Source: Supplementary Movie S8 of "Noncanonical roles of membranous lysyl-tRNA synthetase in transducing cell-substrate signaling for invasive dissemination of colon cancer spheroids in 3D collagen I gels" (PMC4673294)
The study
The authors embed spheroids of human colon cancer cells in 3D collagen I gels, change the level of lysyl-tRNA synthetase (KRS) or add inhibitors, and film the spheroids to test what KRS does in cell behaviour and cell adhesion signalling.

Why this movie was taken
It is part of the comparison of SW620 spheroids carrying control shRNA with spheroids stably carrying shRNA against KRS. This one is a knockdown (shKRS#2). The gel is 2 mg/ml collagen I, and imaging began about 3 h after embedding. Single greyscale transmitted-light panel, no fluorescent marker. Scale bar 40 µm. The printed clock runs from 00:00 to 001:23:30, read as days:hours:minutes, so about 47.5 h. The stated frame interval ("every minute for 30 min") does not fit this clock; 30 min may be meant.

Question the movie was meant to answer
How do the spheroid's outline and the cells at its edge behave over time in the collagen gel when KRS is knocked down?

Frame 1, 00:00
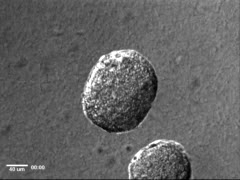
SW620 cells, from a lymph-node metastasis of a human colon carcinoma, are packed here into a spheroid held together by cell-cell adhesion and surrounded by collagen I. Whether such a cluster stays whole depends on a balance. Cadherin junctions and cortical tension keep the surface rounded, while edge cells that engage collagen through integrins can build focal adhesions, extend actin-driven protrusions, pull on fibres and crawl out, with matrix proteases opening space if needed. KRS normally charges tRNA with lysine; in other work, a pool at the plasma membrane associates with the 67-kDa laminin receptor and promotes migration. Knocking KRS down asks whether edge cells still loosen their contacts and enter the gel, although reduced protein synthesis or growth could also alter the outcome.

About 3 h after embedding, the spheroid is a compact oval of roughly 140 by 155 µm, and its neighbour is similarly rounded. Its margin is nearly continuous, with no clear protrusions or escaped cells, so cohesion dominates for now. A few rounded bodies at the upper rim are probably surface cells or blebs. The collagen shows no obvious alignment toward the spheroid, though individual fibres are not resolved. Without the control, this compactness cannot be credited to knockdown; it may simply be early.

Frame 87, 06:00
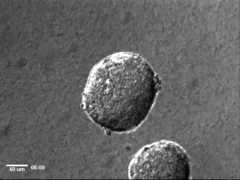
The spheroid stays cohesive and draws in slightly, while its surface blebs and sheds or pushes out material at a few local sites. Its mean radius falls by about 2% in the first 3 h, the rounded bodies along the upper rim mostly smooth away, a small notch in the right flank fills in, and the neighbour's rim evens out. Junctions and cortical tension pulling surface cells into line would do this, though settling or a small focus change could add to it.

At 01:00 a thin-walled dome roughly 12 µm wide swells from the upper rim and is gone by 02:00, as a bleb would be once actomyosin rebuilds beneath its membrane. Small beads are more lasting: they stand on the left flank by 00:30, at the lower left rim by 2 to 3 h, and on the right flank from about 3 h, where the cluster grows to some 30 to 35 µm along the edge. They are only a few micrometres across and stay against the spheroid, so they are probably blebs or fragments of dying cells being extruded; bleb-driven early protrusion remains possible. No tapered, collagen-gripping protrusion or escaping cell is visible.

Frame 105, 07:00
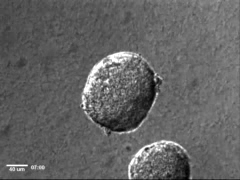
The spheroid holds its shape over this hour, and only the material at its rim reorganises. The right-flank cluster no longer lengthens along the edge. Instead, its separate beads merge into a more compact knob at the upper end, while the lower beads become less distinct, and the whole cluster reaches barely any farther into the collagen. Such reshaping could be blebs retracting and re-forming under cortical contraction, or dying-cell fragments settling together; without a death or actin marker, the two cannot be told apart.

The small cluster at the lower left rim changes from blunt to slightly pointed by about 06:30 and stays so. That could be a first, actin-driven grip on collagen, but the change is only a few micrometres and no cell body follows it. The left-flank beads and the neighbour's rim barely change. Fine texture inside the spheroid shifts while its outline stays put, so cells or their contents probably move within a still-cohesive mass.

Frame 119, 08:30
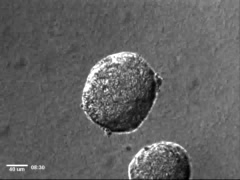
The spheroid remains a cohesive mass, and none of its edge cells gains ground in the collagen over these 90 minutes. Its size hardly changes, while the lower right flank and underside become slightly straighter and stay sharply bounded. Junctions and cortical tension are probably still holding the surface cells in one sheet, although so small a flattening could also come from cells shifting inside.

The right-flank knob keeps remodelling in place: it looks briefly more angular at 08:00, then lies as a rounder, beaded mass against the rim by 08:30, without reaching farther out. The lower left cluster also stays put and still looks like a few beads with a blunt tip. That weakens the earlier idea of a first grip on collagen, since a working protrusion would be expected to lengthen or draw a cell body after it. Extruded fragments or stationary blebs fit better, but remain unproven. The neighbour is equally quiet, so the lack of invasion is not peculiar to one spheroid.

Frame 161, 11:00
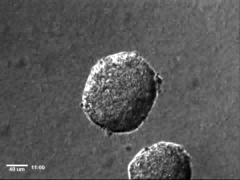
The surface cells start to lose their even alignment, but the spheroid still does not release them into the collagen. From about 09:30, small rounded bodies stand out along the upper left rim, a slight peak forms at the upper right, and the left-flank bead becomes more distinct. The neighbour's upper right shoulder also turns from smoothly curved to angular and bumpy by 10:30, so the roughening is not peculiar to one spheroid. It partly reverses the smoothing seen by 06:00.

Individual edge cells are probably rounding or bulging as local tension or contacts change; division, blebbing and early extrusion of dying cells would look alike here. Cohesion still dominates, because the overall size and outline barely change and no bump lengthens into a protrusion or leaves the mass. The right-flank knob becomes slightly more angular and the lower left cluster keeps its place, with neither advancing, which further favours stationary blebs or shed material over collagen-gripping leaders.

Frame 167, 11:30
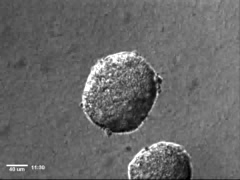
The spheroid stays cohesive through this half hour, and its edge cells still gain no ground in the collagen. Its size and outline are essentially unchanged, and the lower flank stays sharply bounded, so junctions and cortical tension probably still outweigh any pull from the matrix.

Only the small surface bodies differ. Below the right-flank knob, the beads stand out more separately against the rim, while the knob itself keeps its position and reach. The lower left cluster also stays put. Blebs re-forming or dying-cell fragments shifting could separate the beads this way, but a slight focus change could too, since the gel texture also looks different.

The surface roughening does not build: the body at the upper left rim is less distinct, and the neighbour's shoulder looks no more angular. This fits local, perhaps reversible bulging better than progressive loosening of contacts, although half an hour is too short to exclude slow loosening.

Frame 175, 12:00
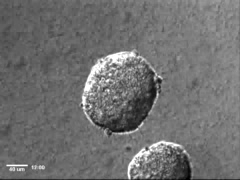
The spheroid still holds together and no edge cell advances. Faint, hair-thin lines run outward from its lower right rim toward the neighbour, and one of them has lain in the same place since about 09:00. They could be collagen fibres anchored at the rim, perhaps under integrin-linked actomyosin tension, or fine filopodia-like extensions. Their fixed position fits static fibres better than filopodia, which usually come and go within minutes, and they are close to the limit of what the image resolves. Being a little clearer now is not enough to say that edge cells have begun to pull, because brightness and gel texture change in the same frames.

Elsewhere the small peak at the upper right rim stands out a little more, probably one surface cell or bleb bulging. The right-flank knob and lower left cluster keep their reach. Fine texture inside the spheroid changes while the outline stays fixed, so cells or their contents may shift within a cohesive mass, but a focus change could look alike.

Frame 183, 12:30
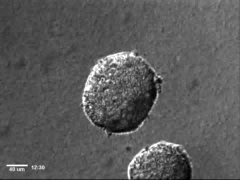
The spheroid remains cohesive and its edge cells gain no ground, but the material at the lower left rim contracts. The rounded bead there shrinks to a smaller, slightly pointed remnant, with its tip no farther into the collagen. A bleb drawn back by cortical actomyosin would do this, as would a dying-cell fragment collapsing or turning; a leading protrusion would be expected to lengthen.

The hair-thin lines off the lower right rim stay where they were and neither thicken nor lengthen. Stationary lines of constant length look more like fixed collagen fibres than growing protrusions, and they give no sign that traction on the gel is rising. A tiny dark gap on the lower right flank is too small to interpret.

The neighbour's upper right shoulder becomes bumpier again, probably as surface cells bulge or round up, but nothing leaves it. Surface remodelling therefore continues in both spheroids without visible invasion.

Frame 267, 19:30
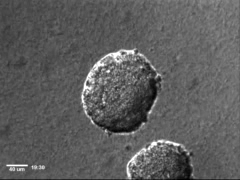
The spheroid stays cohesive for seven more hours, but some surface cells now bulge out of the smooth sheet without entering the collagen. On the lower right flank, the dark gap I called uninterpretable at 12:30 proves to be an early sign: from about 14:30 the rim there becomes uneven, and by 19:00 a rounded, roughly 10 µm body interrupts it. Between 17:00 and 19:00, when no images were taken, a second rounded body joins the existing peak along the top. The neighbour's right flank becomes scalloped from about 13:30 and carries a dark bead on its shoulder by 19:00.

These bodies approach cell size, so they are probably edge cells rounding up, through division, local loss of tension or early extrusion; none tapers or elongates into the gel. Meanwhile the left flank smooths, and the right-flank knob and lower left remnant stay put without extending. One hair-thin line off the lower right rim can be followed in the same place until 17:00 without lengthening, as a fixed collagen fibre would be, so it is no evidence of growing traction. Surface cells can therefore loosen their alignment while junctions probably still hold them to the mass.

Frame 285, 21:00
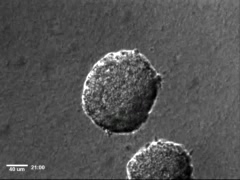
The spheroid stays cohesive, but the bulging edge cell on its lower right flank does not simply return to line. The rounded body loses its outline from about 20:00, and by 20:30 to 21:00 a pale, shallow swelling lies along the same stretch, outside the dark edge of the mass. The cell may have flattened into a broad bleb or a spread bulge, or moved partly out of focus; detachment seems unlikely, because nothing lies free in the gel beside it.

The neighbour sends out a short process. The bead on its right shoulder becomes slanted and pointed by 20:00 and keeps that shape to 21:00, reaching less than 10 µm from the rim, while a second small spike stands on its top. These could be short actin-driven protrusions testing the collagen, or deformed blebs, and no cell body follows either. On the main spheroid, the right-flank knob and lower left remnant gain no ground, so invasion is not evident.

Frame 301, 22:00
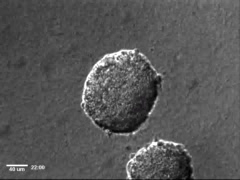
The spheroids keep exchanging surface bulges while staying cohesive. On the main spheroid, the pale swelling along the lower right flank becomes larger and clearer by 22:00, some 30 µm along the rim but under 10 µm deep. Its smooth, pale look suggests a broad bleb or a thin, flattened cell margin; it does not taper into the gel. A second, rounded body about 6 to 8 µm across appears on the lower left flank by 21:30 and keeps its place and shape to 22:00. A single bleb usually retracts within minutes, so this is more likely a stalled bleb, a rounding edge cell or an extruded fragment, although blebs re-forming at one spot cannot be excluded at this frame interval.

The neighbour loses the slanted process on its right shoulder by 21:30. If that was an actin-driven protrusion testing the collagen, it did not mature into a lasting grip. The short spike on its top persists without lengthening, and by 22:00 a pale, rounded body bulges from its left shoulder. The right-flank knob and lower left remnant gain no ground, and no cell is seen moving into the gel.

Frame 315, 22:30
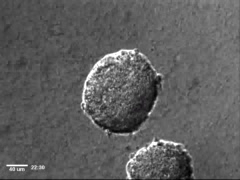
The spheroid stays cohesive and its surface is almost static over this half hour, so no edge cell gains ground in the collagen. The pale swelling along the lower right flank is still there and spreads no farther into the gel, so it is bulging, not crawling. The rounded body on the lower left flank is still attached at the same place, now for at least an hour, and looks slightly longer along the rim. That persistence further favours a rounding edge cell, stalled bleb or retained fragment over a single short-lived bleb. The right-flank knob and lower left remnant keep their reach.

On the neighbour, the pale bulge on the left shoulder keeps its place but becomes less distinct, perhaps partly drawn back by the cortex, while the short spike on top remains without a cell body following it. Fine texture inside the main spheroid changes beneath a fixed outline, which may be cells or their contents shifting or a small focus change; the two cannot be told apart.

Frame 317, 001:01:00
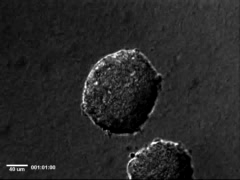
The spheroid remains cohesive across a two-and-a-half-hour gap in the imaging, and its edge cells have changed shape without moving into the collagen; what happened in between cannot be known. Its size and outline hardly differ, and the right-flank knob and lower left remnant keep their reach. The pale swelling on the lower right flank is gone, as expected of a bleb or loose bulge drawn back in, and a tiny dark point juts from the rim there instead. The body on the lower left flank is still attached after more than three hours, now more like a small beaded group, which makes a single short-lived bleb unlikely.

On the neighbour, a thin-walled dome at least 12 µm wide now occupies the top where the spike stood, so the spike has not become an invasive protrusion. The bulge on the left shoulder has persisted at the same spot and is now a sharply outlined dark body of roughly 10 µm. A small dark bead sits again on the right shoulder, close to where the slanted process stood at 20:00 to 21:00. The larger bodies probably mark cells bulging, rounding for division or being extruded as they die. The image is much darker overall, so the darker interior is not evidence of cell death.

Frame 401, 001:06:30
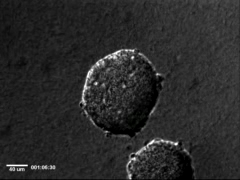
The main spheroid stays cohesive, but tension at its surface seems to be redistributing, so the outline turns more angular without releasing a cell. The lower right flank straightens as its rim draws slightly inward, and from about 001:04:30 to 05:00 it meets the underside at a dark, pointed corner. An edge cell bulging there, or neighbouring cells contracting beside an anchored point, would both do this.

The right-flank knob projects a few micrometres farther and looks more angular. Some of that is the rim above it receding, and no cell body follows. The left-flank group becomes one distinct round bead from about 001:04:00 to 05:00, while the lower left remnant goes from pointed to blunt, both more like blebs or extruded material than matrix-gripping leaders.

The neighbour is more active. Its right-shoulder bead lengthens from about 001:03:30 into a narrow dark process of some 8 to 10 µm by 06:30, at nearly the same site as the brief process of 20:00 to 21:00. An edge cell there may be protruding again. The top dome flattens, the left-shoulder body persists, and a separate round body of nearly 10 µm stands higher on the right shoulder from about 04:00, probably a cell rounding or being extruded.

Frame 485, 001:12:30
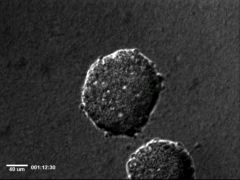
The main spheroid stays cohesive, and its surface cells keep reworking the rim without any of them moving into the gel. The pointed corner on the underside blunts into small beads by 001:07:30 and stays so, as expected if an edge cell relaxes or blebs; an anchored protrusion would more likely keep its point. The right-flank knob breaks into separate beads without gaining reach, and a small body emerges on the upper left rim by 12:30.

The neighbour sends an edge-cell process into the collagen. The short process on its right shoulder lengthens from about 8 to 10 µm to 15 to 20 µm by 08:30, joined to the rim by a thin shaft, and its thicker tip creeps on to about 20 to 25 µm by 12:30. That is only a few micrometres per hour, so this is probably a slow, actin-based protrusion held by weak or immature adhesions, and no cell body follows it. The round body higher on the shoulder is lost only around 08:00, after the process had begun, so the process is not that body shed. The left-shoulder body also fades.

Several bright spots inside the main spheroid barely shift over six hours, which argues against large movements of cells within the mass.

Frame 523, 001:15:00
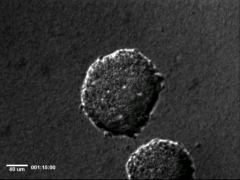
The main spheroid holds its outline while its contents rearrange locally, and no edge cell enters the collagen. Two bright spots in the upper left interior fade gradually, one toward the right flank strengthens into a short bar, and the lowest one stretches as faint oblique streaks appear around it from about 001:14:00. The two central spots stay put, so the mass is not rotating or flowing as a whole. Cells changing shape, or dying cells and vacuoles shifting beneath the surface, would do this. A slight focus change could add to it, but the steady central spots argue against that as the whole cause.

At the rim, the left-flank bead, the upper left body and the right-flank knob persist without gaining reach, and the lower right flank becomes only slightly uneven. The neighbour's process stops advancing: its tip stays about 20 to 25 µm out as a compact dark knob, while the shaft back to the rim grows faint. The shaft may be thinning or leaving the focal plane. A tip that holds its ground without drawing a cell body after it suggests a grip on collagen too weak, or contacts behind it too strong, for the cell to follow.

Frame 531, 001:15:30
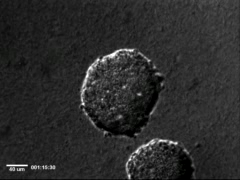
The spheroid shows no real change in shape over this half hour: its outline, the right-flank knob, the lower left remnant and the blunted corner on the underside all keep their positions, and no edge cell extends into the collagen. At about 39.5 h on the clock, surface cohesion therefore still holds. The neighbour is equally static, with the tip of its process in place and the shaft still faint.

Inside the mass, the bar toward the right flank becomes brighter and more compact, while the central and left-hand spots dim without moving. Local rounding of a cell, or a vacuole or dying cell shifting, could do this. However, fine texture changes at once throughout the spheroid and the gel, so image processing or focus may contribute. The oblique streaks around the lowest spot have largely faded, so my earlier use of them as evidence of cell rearrangement was too strong.

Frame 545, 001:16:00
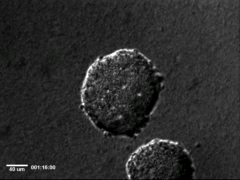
The spheroid does not visibly change over this half hour. Its outline stays fixed, the right-flank knob, left-flank bead and lower left remnant keep their reach, and no edge cell extends into the collagen. At 40 h on the clock, roughly 43 h after embedding, junctions and cortical tension probably still hold the surface cells in place. Stillness alone cannot show whether these knockdown cells fail to grip collagen or grip it without loosening their contacts. The neighbour is just as static, and the tip of its process neither advances nor retreats.

Inside the mass, the bar toward the right flank dims slightly and looks less elongated without moving, while the other spots also keep their positions. Its brightening in the last interval therefore did not continue, so I was too quick to suggest a cell rounding or a vacuole shifting there; a small fluctuation in contrast or focus is enough to explain it.

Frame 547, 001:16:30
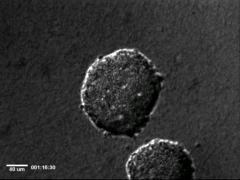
The spheroid again shows no clear change over this half hour, and none of its edge cells moves into the collagen. The outline, the right-flank knob and the beads on the underside keep their positions and reach. The left-flank bead looks slightly less distinct, but the difference is no larger than the texture flicker across the image. The neighbour's process also holds its tip in place. Surface cohesion therefore persists, although this quiet interval cannot separate strong cell-cell contacts from weak grip on collagen or low motility.

Inside the mass, the bright spots keep their positions relative to one another, which argues against bulk flow or rotation but not against small movements of individual cells. A faint oblique streak can still be traced beside the lowest spot, so its apparent fading at 001:15:30 was probably at least partly a contrast change rather than cells rearranging.

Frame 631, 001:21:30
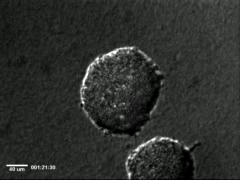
The neighbour's process thickens or returns to focus and still draws no cell into the collagen. From about 001:18:30 to 19:30 its faint shaft darkens again until shaft and tip form one continuous process 20 to 25 µm long, and it keeps that length to 21:30. Its tip has stayed in place since about 12:30, so this is the same process strengthening, not a new one growing out. A bright bulge also builds up on the shoulder at its base, as if the cell that owns the process were rounding or pushing outward there, though the cell body remains in the rim. Cytoplasm moving into the shaft or a focus shift could both darken it. An edge cell that keeps a process out for more than ten hours without following it probably grips collagen too weakly, or is held too firmly by its neighbours.

On the main spheroid, the upper left rim bead fades by about 20:00, probably retracted or lost, while the knob and lower left remnant gain no reach. Inside, the right-hand bright spot fades from 21:00 as spots near the centre sharpen, suggesting local rearrangement or a small focus change.

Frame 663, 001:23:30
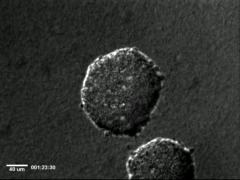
The neighbour spheroid draws back the longest process either spheroid has sent into the collagen. The process keeps its length of 20 to 25 µm until about 001:22:30, shortens by 23:00, and is a dark stub of less than 10 µm by 23:30. After more than ten hours of holding still, it withdraws within about an hour; its far end comes back with it and leaves nothing visible in the gel. Lost grip on collagen plus actomyosin contraction would cause this, though a break or a focus change could look similar.

The main spheroid keeps its size and outline, with only slight beading along the lower right rim. A bright spot stands again toward its right side, which fits a focus or contrast change at least as well as rearrangement. At 47.5 h, these knockdown cells have remodelled their surface and probed the gel more than once, but none has visibly invaded. In the companion movie of SW620 spheroids with control shRNA, spikes appear by about 14 to 16 h and elongated cells are leaving the mass by 20 to 22 h, so failure to leave sets the knockdown apart, although that control spheroid also began rougher and more loosely packed.

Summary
SW620 cells in this spheroid are held together by cell-cell adhesion and probably cortical tension; to invade, edge cells must grip collagen, pull on it and loosen those contacts. Over 47.5 h the balance stays with cohesion. The compact oval of 00:00 draws in slightly and smooths by 03:00 to 06:00 while small beads gather on its flanks and lower left rim; the right-flank group compacts into a knob by 07:00. From about 09:30, surface bodies come and go. One of roughly 10 µm on the lower right flank gives way to a broad pale swelling from 20:30 to 22:30, which is gone at 001:01:00. On day 1 the underside becomes angular (from about 04:30), then blunts into beads by 07:30. The knob reaches only a few micrometres farther, and no cell leaves the main spheroid. The neighbour probes the gel repeatedly: a short process stands on its right shoulder at 20:00 to 21:00, and from 001:03:30 a second one grows at nearly the same site, reaches 20 to 25 µm by 001:12:30, holds until 001:22:30 and is a stub by 001:23:30. The main outline ends about 6% wider than it began. No images exist between 17:00 and 19:00 or between 22:30 and 001:01:00.

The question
With KRS knocked down, the spheroids keep compact, mostly continuous outlines. Edge cells bulge, bead and occasionally probe the gel, but none visibly migrates into it. Frames 00:00, 11:30, 22:00, 001:12:30 and 001:23:30 show this. The companion movie with control shRNA looks different: spikes form by about 14 to 16 h, and elongated cells leave the mass by 20 to 22 h. The companion that is probably the second knockdown clone stays compact, with beaded rims and one lasting process. Together they support a link between KRS loss and non-invasion. The comparison is still limited: each movie shows only a few spheroids in one focal plane, and the control spheroid starts rougher and looser. No movie separates strong cell-cell contacts from weak collagen grip, low motility or poor growth. In other work, KRS binds the 67-kDa laminin receptor at the plasma membrane and enhances migration (PMC7760260). That offers one route, but nothing here reports it. Clone identity is also uncertain.

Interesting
The neighbour's process advances by only a few micrometres per hour, holds its tip still for about ten hours, then withdraws within about an hour, and no cell follows. The probable second clone keeps a similar process, so knockdown cells may protrude but fail to mature adhesions or to free the cell body. Confidence is moderate for the behaviour and low for the cause. Test with membrane and paxillin reporters plus collagen reflection imaging, with and without KRS re-expression.

The main spheroid shrinks by about 2% in radius over 3 h, then widens by about 9% from that minimum, which would mean roughly 30% more volume if depth scaled similarly. Slow division, cell loss balancing division, or early compaction could explain this, and reduced growth could itself limit invasion. The small size change is fairly secure, its cause is not. Test with EdU, cleaved caspase-3 and 3D cell counts against control.

Beads on the right flank and lower left rim stay near the same sites for about 44 h. They may be extruded dying cells retained by the gel, or persistent blebbing sites. Their persistence is fairly certain, their identity is not. Test with annexin V, a membrane-actin reporter and minute-scale imaging, adding ROCK inhibition.

